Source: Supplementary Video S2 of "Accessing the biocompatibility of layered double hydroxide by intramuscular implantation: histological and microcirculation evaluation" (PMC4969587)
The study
The authors implant tablets (5 mm diameter, 2 mm thick) of compacted layered double hydroxide, either Mg2Al-Cl or Zn2Al-Cl, between the external and internal muscle layers of the abdominal wall of adult female Wistar rats. They examine the host tissue 7 and 28 days later by histology and by live imaging of the microcirculation, with sham-operated rats as controls.

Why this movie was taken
It is the Mg2Al-Cl recording at 28 days after implantation, taken over the tablet in an anaesthetised rat before tissue collection. It is a single grey-scale view by Sidestream Dark Field (SDF) videomicroscopy, which lights the tissue with pulsed green LED light. There is no fluorescent marker; blood in vessels appears dark because haemoglobin absorbs green light. The field contains muscle microvessels and is given as 1 mm2 per frame. There are 251 frames; the frame interval is not stated, and no clock or scale bar is visible in the frames supplied.

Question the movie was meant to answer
What are the state of the microvessel network and the blood flow in muscle over the tablet at this time?

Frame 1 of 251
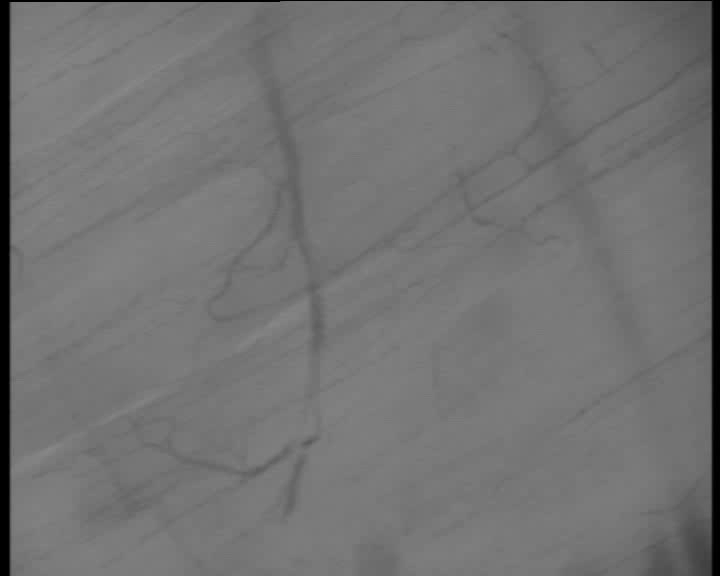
This is the rat's abdominal wall muscle, 28 days after an Mg2Al-Cl tablet was placed between its layers. In skeletal muscle generally, arterioles feed capillaries that run alongside the fibres, and venules collect their blood. Red cells deliver oxygen across the thin capillary walls, while arteriolar smooth muscle sets how much flow each region receives. Haemoglobin supplies the contrast here, so we see columns of red cells rather than vessel walls, and an unperfused or plasma-filled capillary would be nearly invisible. The movie asks whether muscle living against the implant keeps a connected, flowing network, or whether inflammation or fibrosis has disturbed it.

At this moment the muscle retains blood-filled vessels at several levels. Fine capillaries follow the oblique grain of the fibres, and a larger vessel crosses them, joined by thin, curving side branches. A second large vessel runs roughly parallel but blurred, probably deeper. Some small branches wind and interconnect, which could be normal muscle anatomy or remodelling after surgery. The crossing vessel's blood column pales and breaks up near its lower branch point, perhaps because red cells are sparse there or the vessel leaves the focal plane. No obvious haemorrhage stands out. One frame cannot show flow or its direction, so arterioles and venules remain undistinguished.

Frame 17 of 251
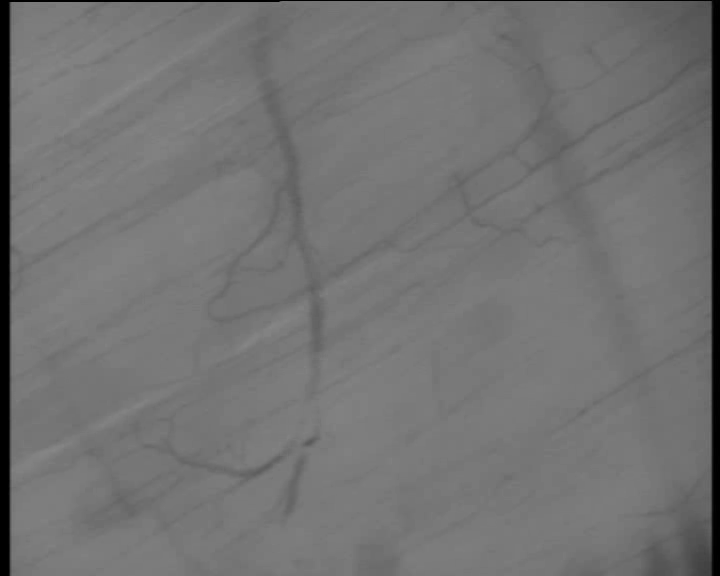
The muscle keeps the same vessels filled through this interval, with no vessel visibly opening, closing or changing calibre. Beside the deeper large vessel, short cross-links join neighbouring capillaries into a ladder along the fibres, and these links stay filled with red cells throughout. In skeletal muscle generally, such anastomoses let blood reach a fibre by more than one route. Fine capillaries vary slightly in darkness along their length, which may reflect red cells passing with plasma gaps between them, but I cannot follow any gap from frame to frame, so flow and its direction remain unproven. The slightly crisper capillaries now probably reflect a poorly compressed first frame rather than recruitment.

The crossing vessel's pale stretch and the dark fragment at its branch point stay in place. A passing plasma gap is therefore unlikely; a dip out of focus, local narrowing or persistently sparse red cells fits better. Stalled blood cannot be excluded there.

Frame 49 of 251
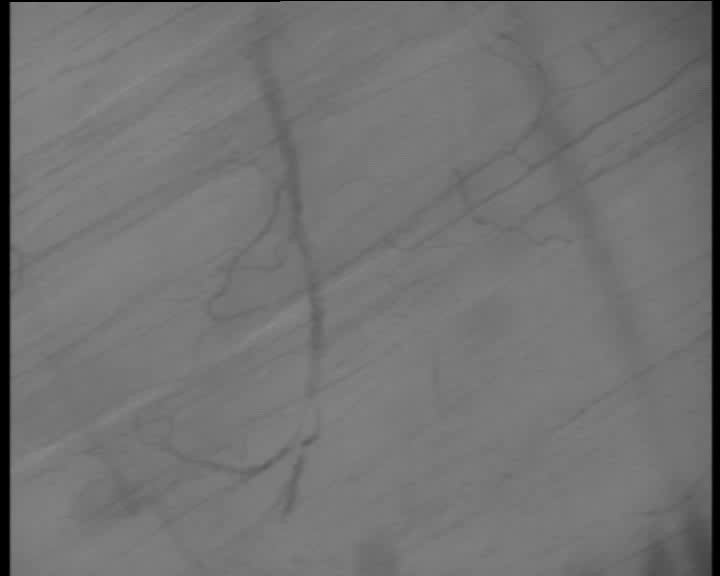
The crossing vessel is carrying blood away from its lower branch point: paler bands, probably stretches with fewer red cells, travel up its column toward its broader, blurred end at roughly 13 µm per frame, and similar bands run along the lower branch toward it. Blood is therefore gathering from a small branch into a larger trunk, which makes the crossing vessel probably a venule. Calibre does not visibly change, so there is no sign of spasm or dilation, and no new leakage of blood appears.

Red cells also arrive in a thin fibre-parallel capillary that passes the crossing vessel's pale stretch. Its dark column, barely visible at first, lengthens from the far side toward the crossing vessel and then past it, over about frames 18 to 45, heading for the lower branch. This is a capillary filling with cells, since growth would be far slower.

The winding link beside the deeper vessel looks interrupted only in the last frame, where the whole picture is redrawn by compression, so that break is not secure.

A faint thread spans the pale stretch and meets the dark fragment. Bands keep emerging on its downstream side, so the vessel there is probably open and conducting.

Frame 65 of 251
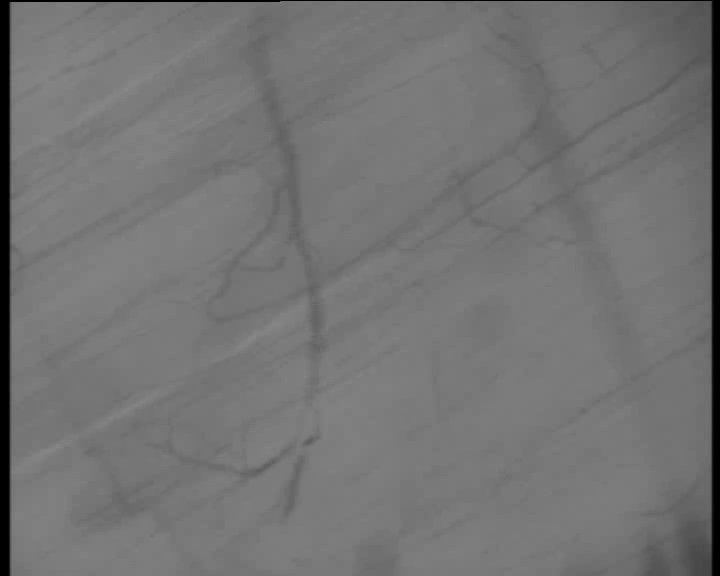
Blood keeps moving through the muscle while vessel calibres hold. In the crossing vessel a compact pale band, probably a stretch poor in red cells, moves steadily away from the lower branch point at about 12 to 15 µm per frame, followed by a darker, cell-rich stretch. The lower branch carries its own pale band toward the crossing vessel, so this branch is draining into it. That is how a venule collects blood from muscle capillaries.

The winding link beside the deeper vessel stays broken near its ladder end for most of the interval, then rejoins within a few frames around frame 60, close to a compression refresh. It does not fill step by step along its length, so this change tells us nothing about direction. Its return does argue against a permanent occlusion.

The small loops at the end of the lower branch remain traceable but faint. In resting muscle, uneven capillary filling is common and need not mean injury.

The dark fragment at the branch point stays put, yet blood moves in the lower branch upstream of it and in the crossing vessel downstream. A complete, lasting block there is therefore unlikely.

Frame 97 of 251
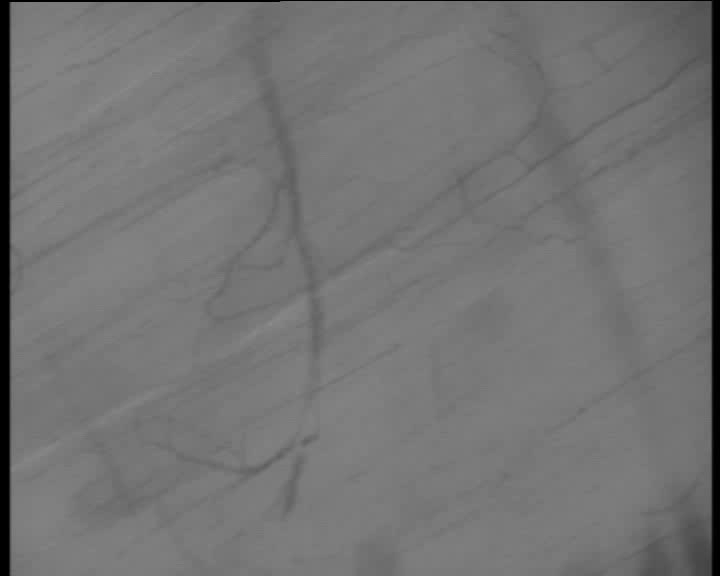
The muscle's venous drainage continues at unchanged calibre: bands of richer and poorer red-cell content keep travelling along the crossing vessel away from its lower branch point, with a long darker stretch passing during this interval. The looping side branch and the deeper large vessel hold their columns too, so there is no sign of vasospasm or loss of perfusion.

The winding link beside the deeper vessel carries a visible red-cell column for most of the interval, then pales near its ladder end over roughly the last eight frames. Because it fades before the final frame's compression refresh, a stretch with few red cells is a likely cause, although its direction cannot be read. The loops at the tip of the lower branch change mainly in that last, redrawn frame, so their fading is less secure.

The dark fragment at the branch point is not entirely constant. It pales around frames 70 to 84, while the thread leading from it into the crossing vessel grows darker, then it regains its contrast in the same place. Red cells spreading along the thread or a small focus change could both do this. Stationary blood alone fits poorly.

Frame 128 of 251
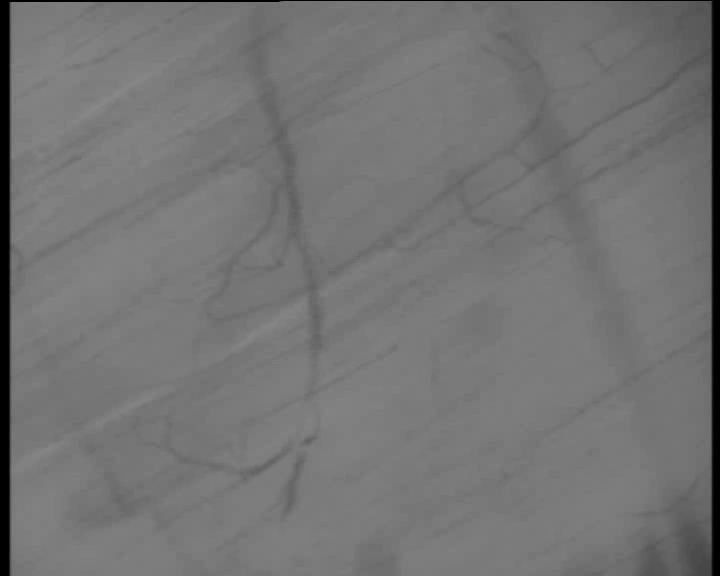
Blood continues to drain along the crossing vessel at a steady pace, its paler and darker bands moving away from the lower branch point at about 15 µm per frame, while the lower branch carries matching bands toward it. Vessel calibre is unchanged.

The finest connections differ more. The winding link beside the deeper vessel remains pale near its ladder end for about twenty frames and then darkens again, so it was probably an open capillary briefly poor in red cells. At the lower branch's tip, an inner limb becomes easier to see beside a fainter outer one, and the short link in the upper side loop becomes traceable as far as the crossing vessel late in the interval. Both become clear close to a compression refresh, so these may be existing vessels redrawn rather than newly filled; sprouting would in any case take hours to days.

The farther part of the lower branch carries a thinner-looking red-cell column than at the start, while its segment next to the crossing vessel stays dark. Fewer red cells may be entering from the tip, or that end may have drifted from focus. The fragment and pale stretch remain, with flow continuing on both sides of them.

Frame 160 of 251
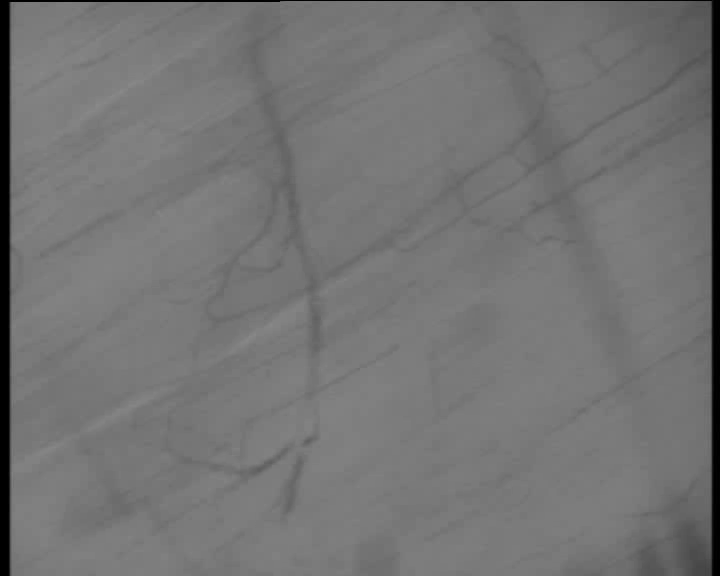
A plasma gap now passes visibly through the muscle's capillaries, and it reveals which way blood is running. From about frame 144, the fibre-parallel capillary beside the deeper vessel loses its red-cell column, first near the junction with the winding link and then progressively farther from the deeper vessel. A dark dot, probably a small cluster of red cells, stays near the deeper vessel meanwhile. By frame 158 a dense column has re-entered from the deeper-vessel side and is advancing toward the junction. Flow in this capillary therefore runs away from the deeper vessel, and the rapid return of cells argues against plugging.

A second gap crosses the short link in the upper side loop between about frames 142 and 152, moving from the loop toward the crossing vessel at roughly 6 to 9 µm per frame, with red cells filling in behind it. Together with the bands moving up the crossing vessel, this shows the loop's link emptying into it, as expected for a venule collecting capillary blood.

Such gaps are a normal consequence of red cells sharing unevenly at capillary branch points. The fragment at the crossing vessel's branch point remains in place, with blood moving on both sides of it.

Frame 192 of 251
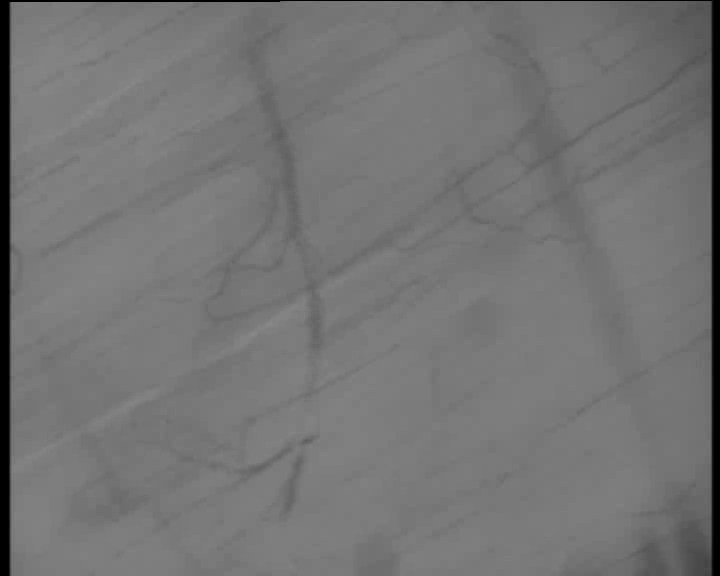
A dense train of red cells now travels through the muscle's capillaries where the plasma gap had been. It arrives from the deeper-vessel side, darkens the junction with the winding link around frames 162 to 170, and then advances along the fibre-parallel capillary toward the crossing vessel, reaching its farther stretch by about frames 180 to 186. Its speed is roughly 6 to 8 µm per frame, about half that of the bands in the crossing vessel. The winding link's ladder side darkens as the train reaches the junction, so the stream probably splits there. Behind the train the capillary pales once more.

This is ordinary capillary traffic: cells arrive in packets separated by plasma, so oxygen supply to a given fibre fluctuates without any vessel closing.

The crossing vessel continues to carry bands away from its lower branch point, including conspicuous pale ones late in the interval. The far part of the lower branch looks still paler, which may mean fewer red cells are arriving through it.

The dark fragment pales from about frame 169 and recovers by 192, though this starts at a compression refresh. It is not completely fixed in appearance, which weakens the case for a stationary plug.

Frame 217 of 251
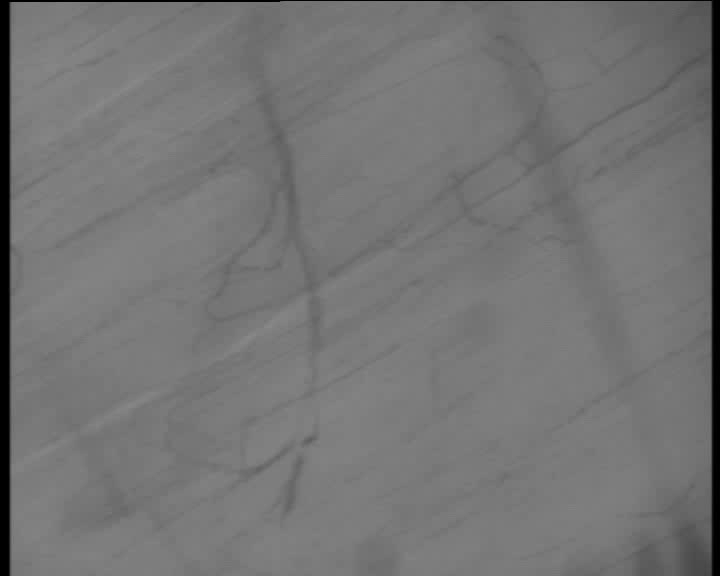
Red-cell content in the crossing vessel now varies most plainly: a long pale stretch, poor in cells, slides along the vessel away from the lower branch point and out toward its broad end, with a dark, cell-rich stretch behind it. It moves at about 15 µm per frame, so drainage is continuous even though the number of cells in it changes from moment to moment.

The lower branch may contribute to this. Its farther part carries its palest column so far, roughly half its starting contrast, while bands still run along it into the crossing vessel. Fewer red cells entering from the branch tip would explain that, although a focus change cannot be excluded.

In the upper side loop, the short link is unclear at its crossing-vessel end for much of the interval and rejoins at the close. Both changes fall on compression refreshes, so they do not show a new gap.

The thread spanning the crossing vessel's pale stretch can be followed down to the dark fragment. With blood moving into this segment from the lower branch and out of it along the crossing vessel, the vessel is probably open there, and the fragment is more likely a narrow, tilted or better-focused part than stalled blood.

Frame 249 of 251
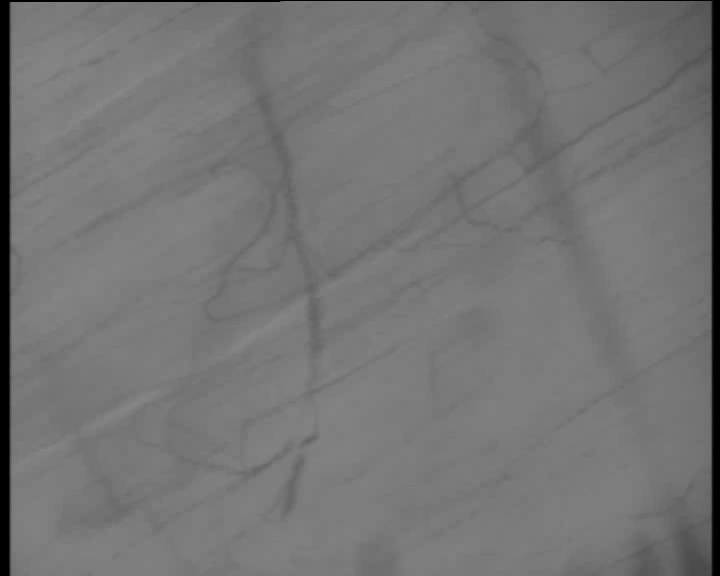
A second plasma gap, followed by a train of red cells, runs through the same fibre-parallel capillary beside the deeper vessel, again away from that vessel and toward the crossing one. Red cells bunch at its junction with the winding link around frame 230; farther along, the column pales near frame 235 and is dark again by 245. The repeat confirms the direction of flow and shows that packets of cells separated by plasma are this capillary's normal traffic. The winding link is also well filled in mid-interval, so neither path is plugged.

Near the origin of the upper side loop, a thin arch to a hooked fibre-parallel capillary becomes visible at about frame 229 and is clearer from 241. Both steps coincide with compression refreshes, so it is probably an existing fine vessel that was poorly drawn before, not one newly filled.

The crossing vessel keeps draining blood away from its lower branch point, the far part of the lower branch regains some of its red-cell column, and no haemorrhage appears. The muscle over the tablet therefore keeps a connected network with moving blood. The fragment is still in place, but continued flow on both sides makes lasting stasis unlikely.

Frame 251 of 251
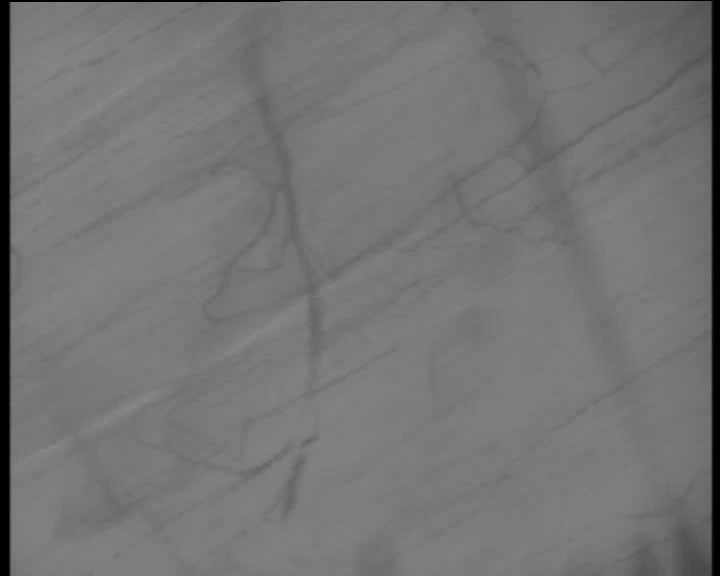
The muscle's circulation shows no real change over these last two frames: the crossing vessel, its looping side branches, the ladder of capillaries and the deeper vessel all keep their blood columns. The hooked capillary end becomes slightly paler, while the thin arch from it to the crossing vessel can still be traced. The tissue shifts by about a micrometre just then, the latest of several small jerks about fifty frames apart, which are probably breaths. Slight movement or defocus therefore explains the softening better than red cells leaving.

The recording ends with muscle over the tablet that holds a connected network without visible haemorrhage, in which blood has been running from small branches into the crossing vessel and along it, away from the lower branch point. Two frames are too few to add to that. The fragment below the pale stretch has not moved, but blood enters from the branch on one side and leaves on the other, so it need not mean stasis.

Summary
In this rat abdominal muscle, haemoglobin outlines red-cell columns, so plasma-filled vessels are nearly invisible. Blood moves throughout. Paler and darker bands run along the crossing vessel away from its lower branch point, and along the lower branch into it, at about 10–17 µm per frame, from about frame 20 to 249 (only weakly resolved before that). Branches emptying into a widening trunk make the crossing vessel probably a venule; the deeper vessel's type and flow are unknown. The crossing vessel's calibre stays steady (a column of roughly 20 µm), without spasm, dilation or haemorrhage.

Capillary traffic is uneven. A thin capillary fills toward the lower branch in frames 18–45. A plasma gap crosses the upper loop's short link toward the crossing vessel in frames 142–152. Beside the deeper vessel, a gap (from frame 144) and then a dense train of red cells (158–186) run along a fibre-parallel capillary away from that vessel, and this repeats in frames 228–245. Many other faint changes, such as those at 49, 193, 217 and 229, coincide with compression refreshes every twelve frames and are not secure. The far part of the lower branch pales to about half its contrast by frame 217, then partly recovers. Elapsed time is unknown because the frame interval is not given.

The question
The movie largely answers it. At 28 days the muscle over the Mg2Al-Cl tablet has a connected network with continuous blood movement, a stable crossing-vessel calibre and no obvious bleeding. Capillary cell trains move at about 6–8 µm per frame. If the recording ran at about 25 frames per second, which is a guess, that is 0.15–0.2 mm/s, close to the 0.24 mm/s reported in resting rat spinotrapezius capillaries [PMC8087980]. Plasma gaps alternating with red cells also travel along a fibre capillary in the day-28 sham recording, so they are not peculiar to the implant. Lasting stasis at the dark fragment is unlikely: blood moves in the lower branch before it and in the crossing vessel after it, although motion within the pale stretch itself could not be resolved. Vessel density was not compared with sham, and leukocyte adhesion cannot be judged here.

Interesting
First, the thin capillary passing the pale stretch fills in the direction of the lower branch (frames 18–45). It therefore probably feeds that branch rather than carrying blood around the pale stretch. My confidence in the direction is moderate; labelled red cells would test it.

Second, the dark fragment pales near frames 70–84 and 169–180 and recovers in the same place. Since blood moves on both sides, a tilted, narrow or better-focused segment fits better than stalled cells. Stepping focus during high-speed imaging would help separate these.

Third, the blurred deeper vessel drifts about 20–25 µm relative to the sharp capillaries between frames 1 and 251, while those capillaries move only a few micrometres. The tissue planes may still slide over each other rather than being tightly scarred together. The shift is well supported; its cause is not. Small jerks about every fifty frames are probably breathing, but the slow drift could be probe tilt or pressure. Depth-resolved imaging with respiratory gating and collagen histology could test this.

